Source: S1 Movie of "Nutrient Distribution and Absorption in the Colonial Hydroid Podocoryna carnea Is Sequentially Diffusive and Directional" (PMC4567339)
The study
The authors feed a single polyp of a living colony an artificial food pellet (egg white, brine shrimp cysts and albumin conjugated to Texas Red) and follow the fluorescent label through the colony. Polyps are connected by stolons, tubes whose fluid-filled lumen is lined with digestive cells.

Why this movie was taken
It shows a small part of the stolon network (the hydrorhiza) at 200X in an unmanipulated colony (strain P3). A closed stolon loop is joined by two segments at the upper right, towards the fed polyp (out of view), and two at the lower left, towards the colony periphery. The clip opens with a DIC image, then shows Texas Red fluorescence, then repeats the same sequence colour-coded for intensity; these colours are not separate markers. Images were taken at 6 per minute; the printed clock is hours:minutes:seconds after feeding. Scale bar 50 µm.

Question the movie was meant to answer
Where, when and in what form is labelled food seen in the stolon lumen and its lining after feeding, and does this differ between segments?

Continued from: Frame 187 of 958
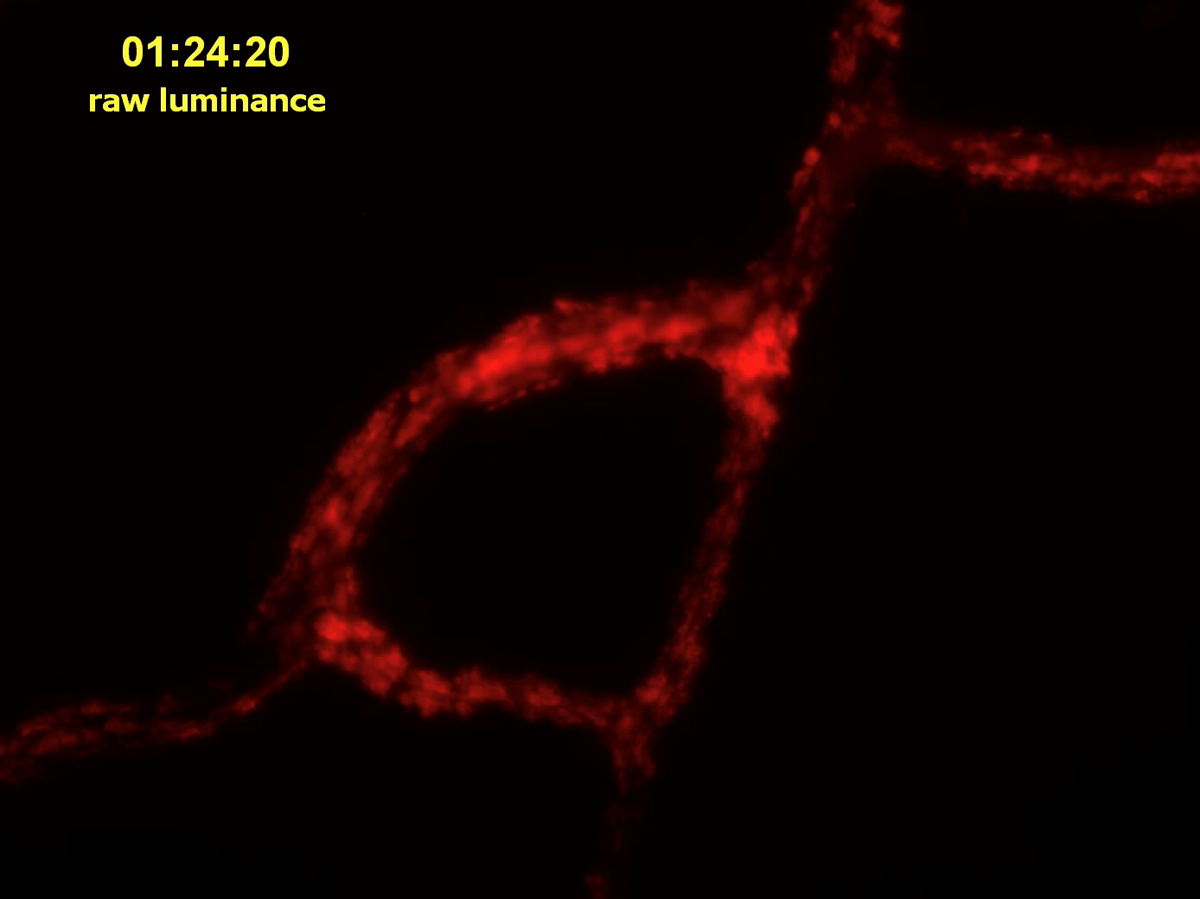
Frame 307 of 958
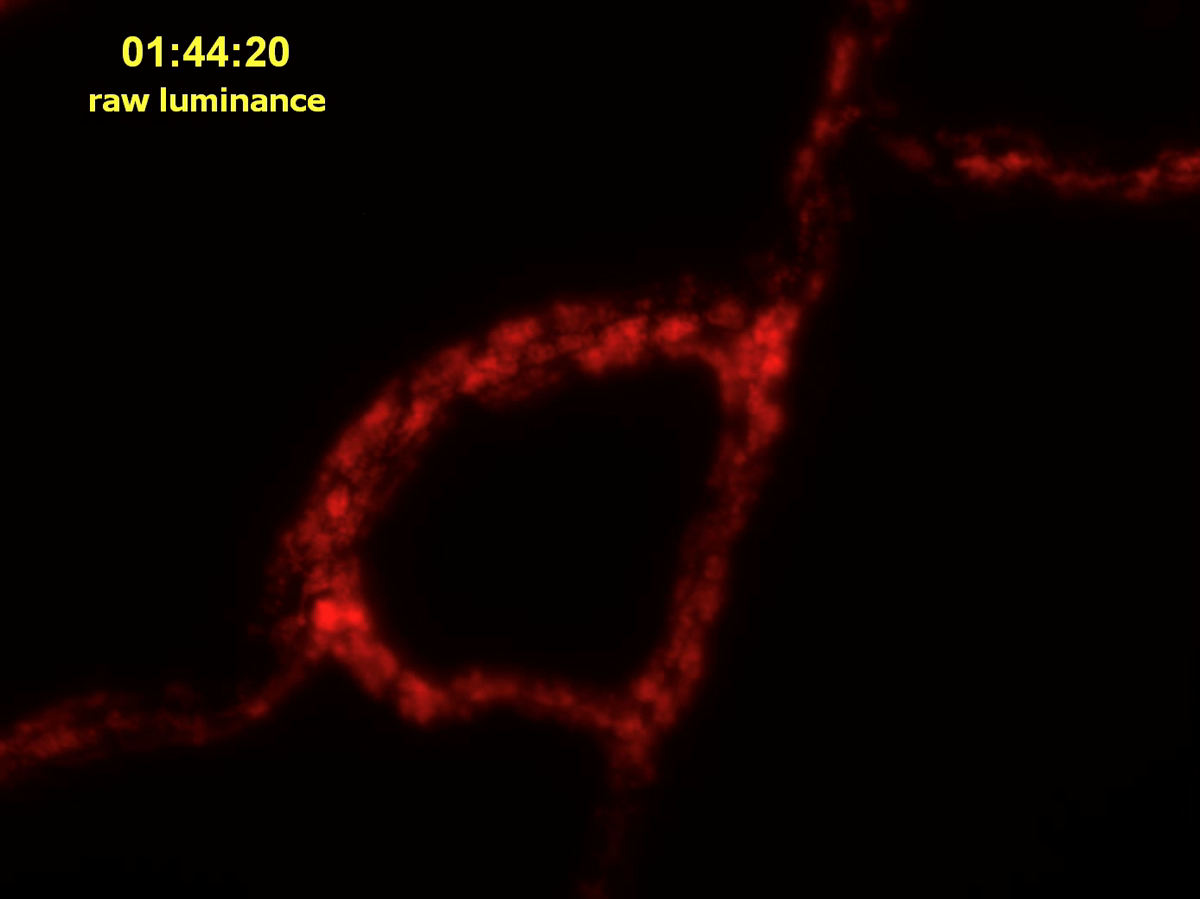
The lining keeps most of its food and goes on gaining, while smaller packets still cross the lumen. At 1:30:40 a dense mass lies in the neck of the peripheral segment off the outer arm; 20 seconds later a similar mass lies about 65 µm farther out, and by 1:31:20 it is leaving view. This is food carried away from the loop. Masses also come and go in the side segment toward the fed polyp between about 1:36 and 1:39, but they stay near the far end of what we can see. At 1:39:20 a small mass sits in the upper arm, and at 1:39:40 a dense one has reached the outer–lower junction. It fades within a minute, yet the junction stays brighter than before, so local deposition probably adds to any tissue bunching.

Clusters in the upper arm and a compact spot in the outer arm keep their places, which favours vesicles inside digestive cells. Label in the arm opposite the outer arm rises by well over half, with no dense mass seen there, while the lower arm stays roughly level. Uptake of dilute or briefly passing food could do this, though dye brightening during digestion is possible. The arms swell and narrow meanwhile, and the fainter peripheral segment stays weakest but gains some label.

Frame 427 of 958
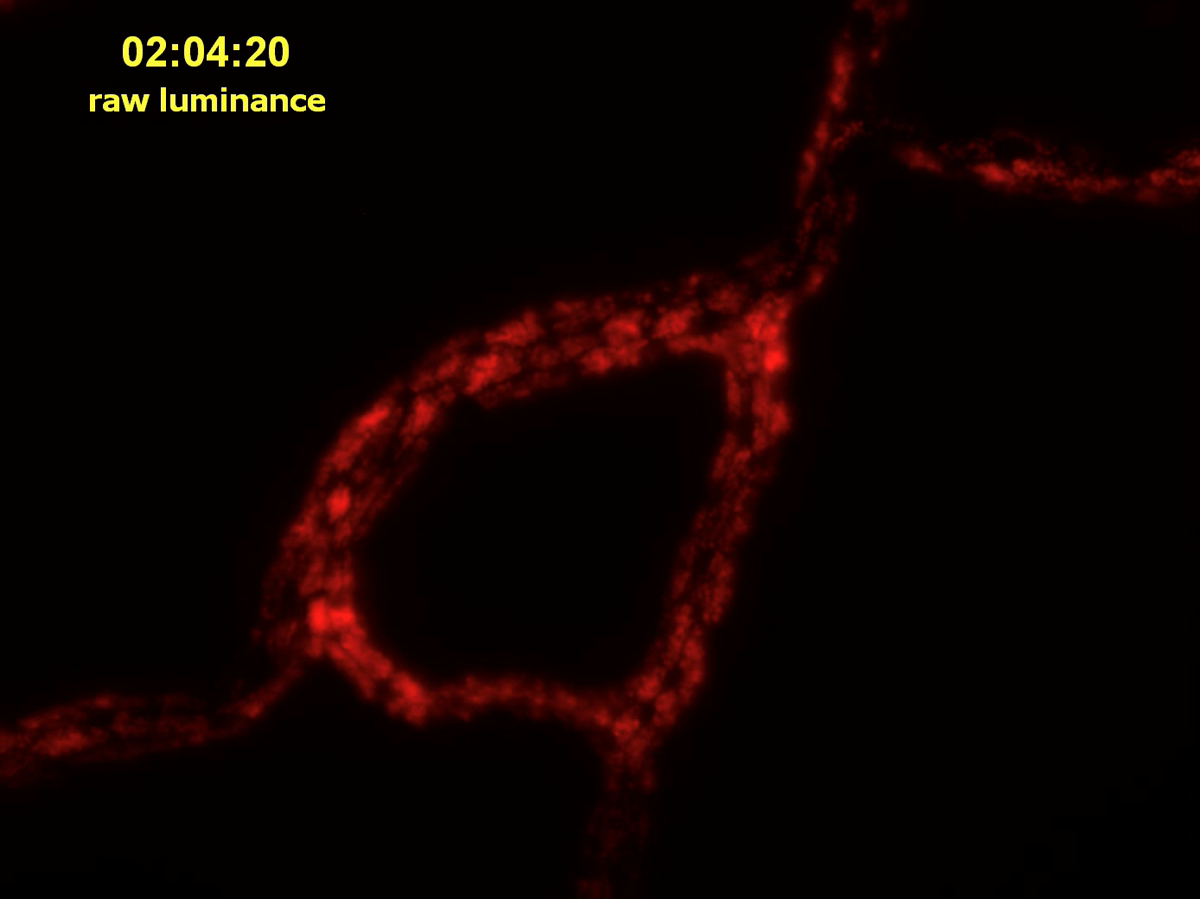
The lining keeps its food while the stolons go on swelling and narrowing, with no dense labelled mass in the loop over these 20 minutes. Clusters in the upper arm and the compact outer-arm spot persist, further favouring vesicles in digestive cells over loose particles.

Uptake probably isn't finished at the start: the arm opposite the outer arm gains about 15% more label by 1:51:00 and the fainter peripheral segment about 40%, before both level off. The outer and upper arms have dimmed slightly by the end, through bleaching or some real loss.

The arms change width largely together, probably as poorly labelled gut fluid enters and leaves the whole loop. Differences are of degree: at 2:04:20 the lower arm is narrow while its neighbour stays partly open. The outer–lower junction dims when the lower arm is wide and brightens as it narrows, so these short-term changes are probably tissue bunching and spreading.

Grains look finer at 2:04:20, but focus has sharpened, so they aren't evidence of new vesicles. One peripheral segment still holds rows of label. The other shows faint mottling with roughly a quarter of the opposite arm's label for the same length, so the difference in retained food persists.

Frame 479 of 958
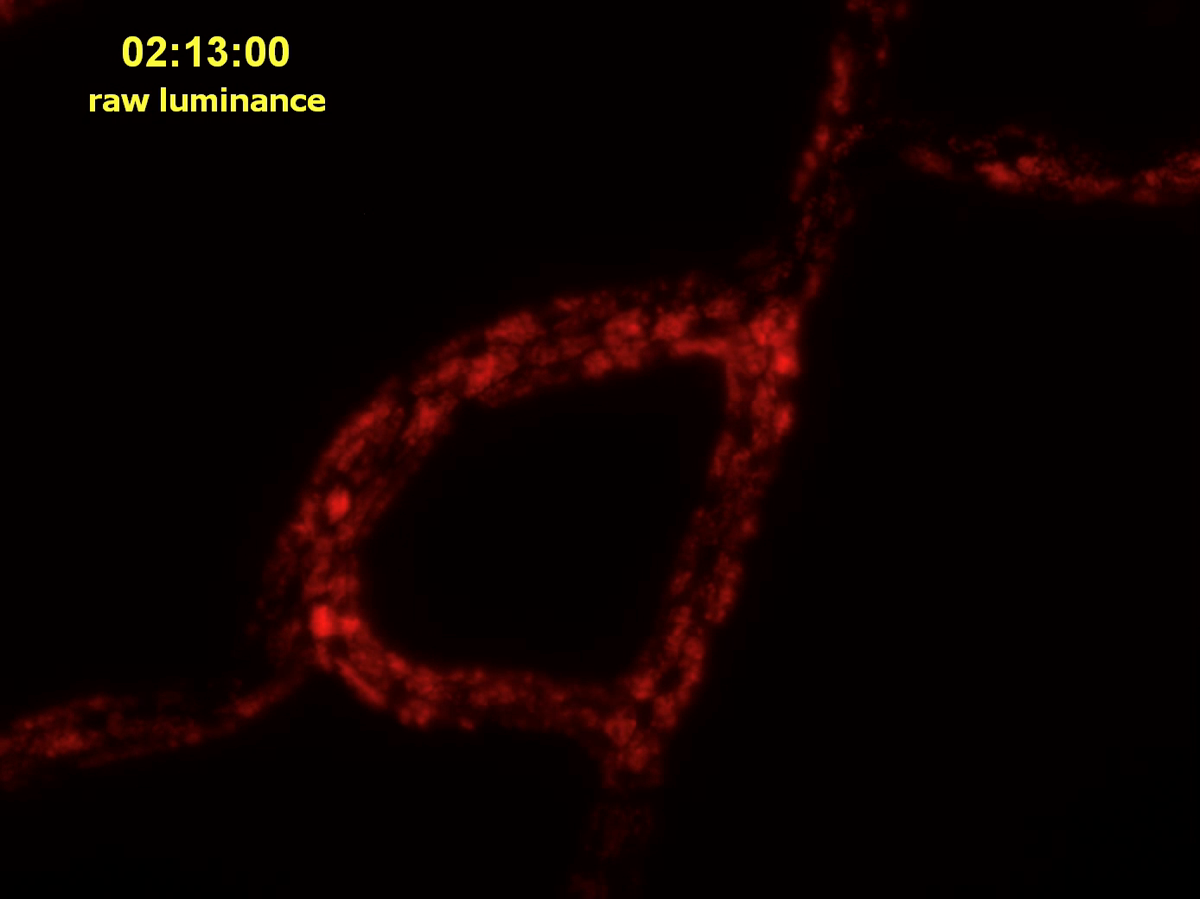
The stolon lumen fills and empties about every two minutes, while the digestive lining keeps its food. The lower arm is narrowest at 2:04:20, 2:07:00, 2:10:00 and 2:12:00, with wider phases between, so the swelling recurs with uneven depth. Polyp pumping probably drives it; axial muscle fibres in the stolon gastrodermis have been proposed to narrow the lumen as it empties [PMC3743812]. The pace is faster than the roughly 4–7 minute lumen cycles measured in intact, growing P. carnea stolons in other work [PMC4659590]; recent feeding might explain that, but this is a guess. As the arm widens, its label spreads into paler rows, and as it narrows the label becomes denser again. These brightness changes therefore mostly reflect moving tissue rather than food gained or lost.

The arm opposite the outer arm and the outer arm open and close in step with it, so one pressure change probably reaches the whole loop. Persistent clusters in the upper arm and the outer-arm spot again favour storage in digestive cells.

No dense food pulse is visible. At the fainter peripheral segment, bright spots end abruptly just past the junction, so well-loaded lining probably stops there.

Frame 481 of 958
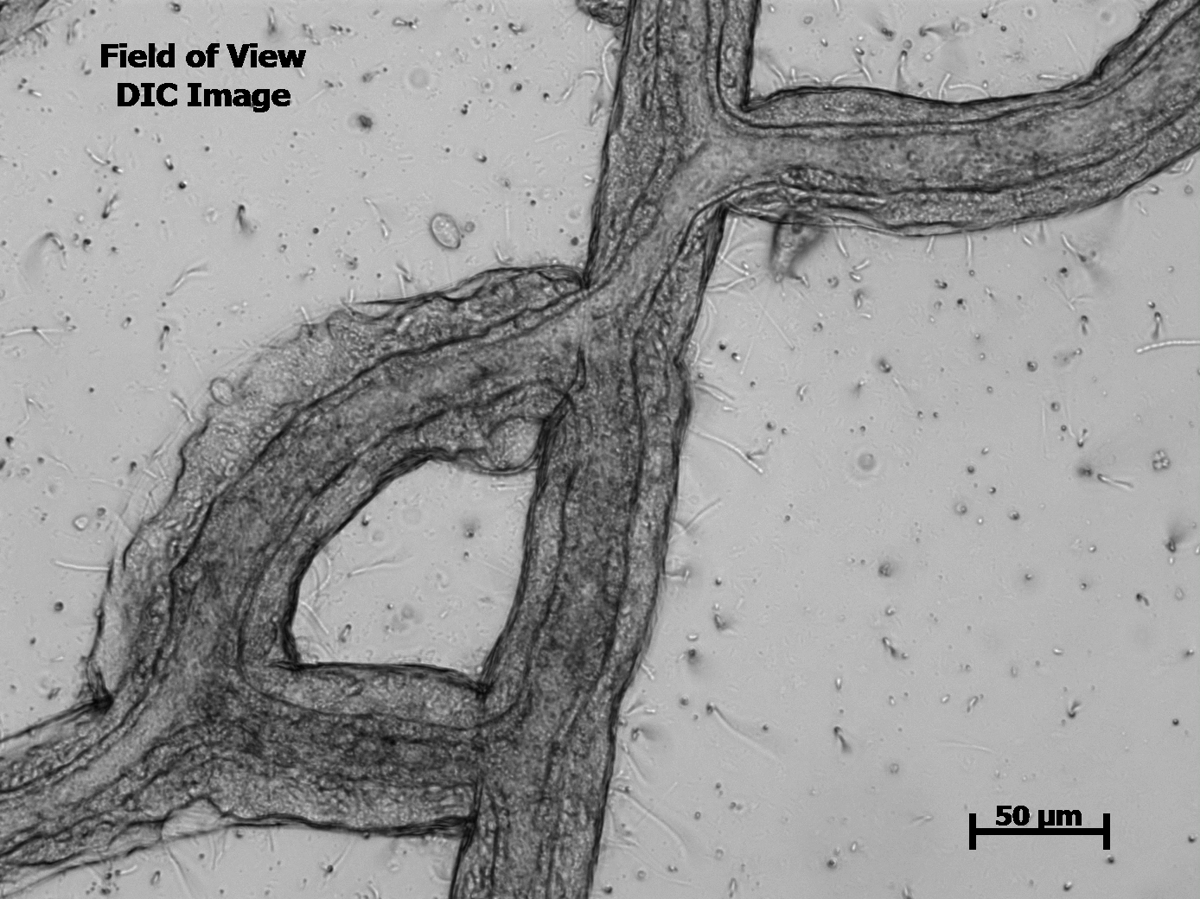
The colony did nothing new here: the stolons have the same shape as in the opening DIC image, so the movie has gone back to its start before replaying in intensity code. The lost signal is not lost food.

After the fluorescence series, this anatomy says more about which tissue holds the meal. Allowing for the offset between the two views, the labelled loop at 2:13:00 matches the darker central band in width, and its unlit interior is about as wide as the opening plus the paler inner flanks. Food is therefore probably confined to the gastrodermis and lumen, the flanks are largely unlabelled outer epithelium, and the dark lines lie near the mesoglea. That answers tentatively what I left open at the start.

The faintly labelled peripheral segment is a full-sized stolon whose central band continues through the junction. Its low signal more likely reflects poorer delivery or uptake than a missing or thin branch, though DIC can't show that its lumen is open.

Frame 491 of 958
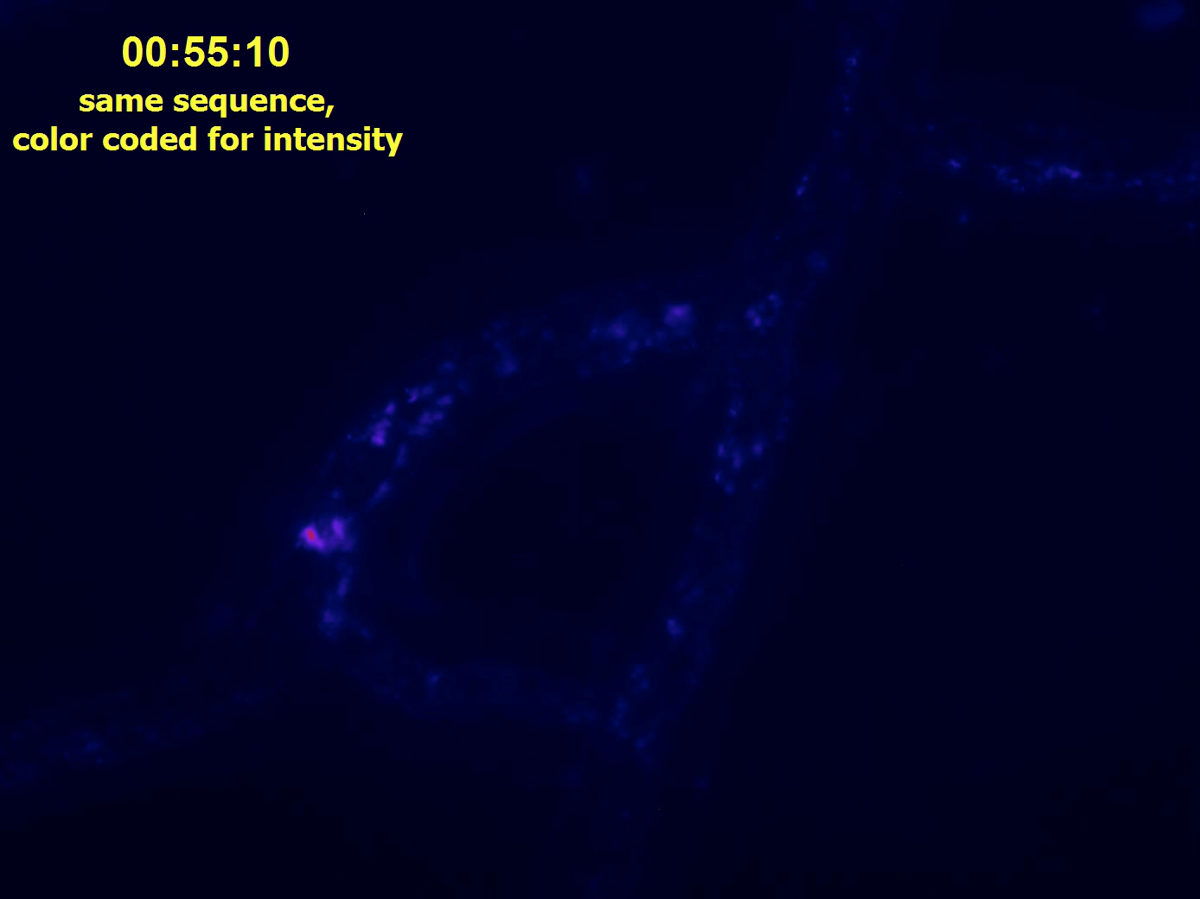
The colony is back before the first clear pulse of food, and the intensity coding shows how little label its lining held then. The clock reads 55:10, but the same images carry times 30 seconds later in the first pass, so events in this replay are not really earlier. Only the compact spot in the outer arm rises well above the rest, while weak grains dot the other arms, both segments toward the fed polyp and, very faintly, the peripheral segment off the outer arm. The other peripheral segment is close to background, so the difference between the two predates that pulse.

The outer arm already has two rows of spots around a darker strip, confirming that the rows I saw appear in the first pass were not new uptake. They converge toward the bright spot and span less than the central band in DIC, which fits a narrow, nearly empty lumen with any label mainly at its lining.

The spots probably hold food from an earlier, unseen delivery or an earlier meal, but autofluorescent vesicles remain possible, especially for the faintest grains.

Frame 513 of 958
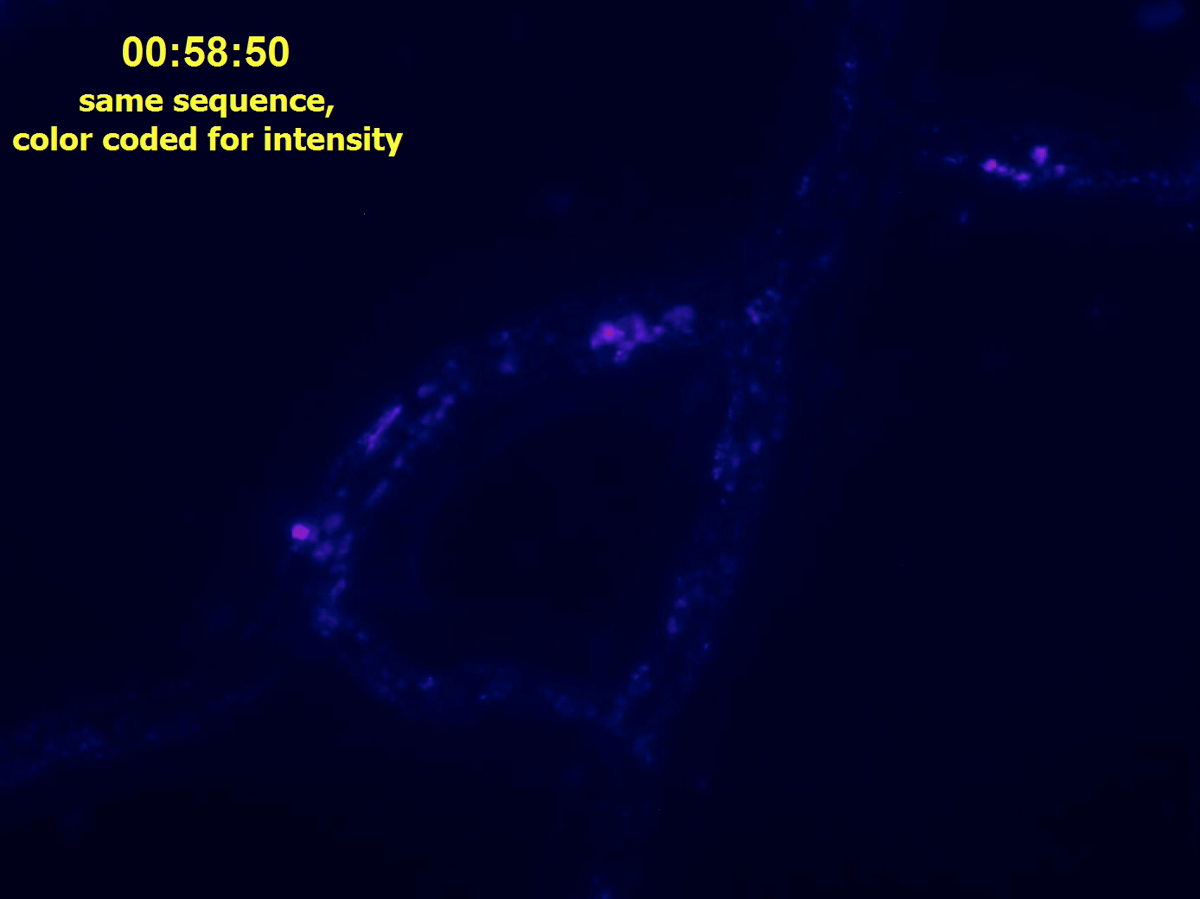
Particulate food is reaching the loop through the shared gut before the smooth glow. Until 57:30 on this replay's clock the lining barely brightens. By 57:50 a bright clump has appeared in the upper arm, and by 58:10 another in one segment toward the fed polyp. Forty seconds later, the patch nearest the junction in that segment is gone and grains remain farther along, toward the fed side, while the upper-arm clump has loosened and lost its peak. So quick a rearrangement fits particles carried by lumen fluid, some perhaps already touching the lining, better than digestion or uptake; the backward shift in the side segment suggests that flow is not one-way. The stretch between the clumps stays dim, so food probably travels in packets.

The outer arm opens meanwhile: its two rows of spots part around a darker strip, and the bright cluster there separates into a compact outer spot and dimmer inner grains, probably as the lumen fills with poorly labelled fluid. The other segment toward the fed polyp and both peripheral ones gain little, so delivery is uneven.

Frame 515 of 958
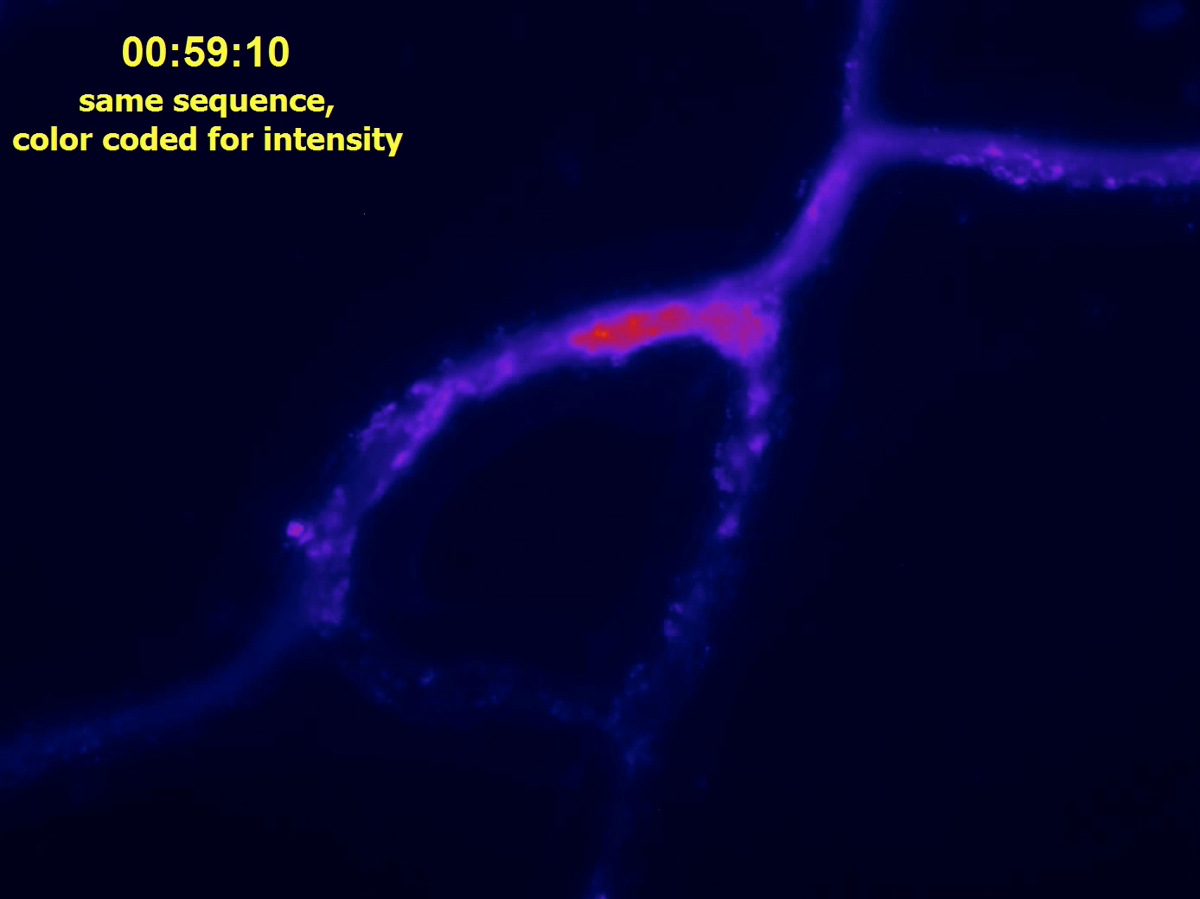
The first large pulse of fluid-borne food enters the loop within these 20 seconds, far too quickly for uptake to explain. This is the same smooth filling seen in the first pass at 59:40. A smooth glow runs through the segments toward the fed polyp, their junction, and the upper and outer arms, then weakens into the peripheral segment off the outer arm. This gradient fits delivery from the fed polyp's side, probably driven by polyp contraction. The densest material extends from the earlier upper-arm clump back to the loop junction, so particles may be piling up there within finer or dissolved label.

The pulse also separates lumen from lining. Label fills the formerly dark strip in the outer arm, while in the arm opposite and the segment joining the loop, fine grains remain beside the glowing core. Those grains probably sit in digestive cells, and the strip is lumen.

The opposite arm brightens only partway down, and the lower arm hardly changes, so the routes fill unevenly.

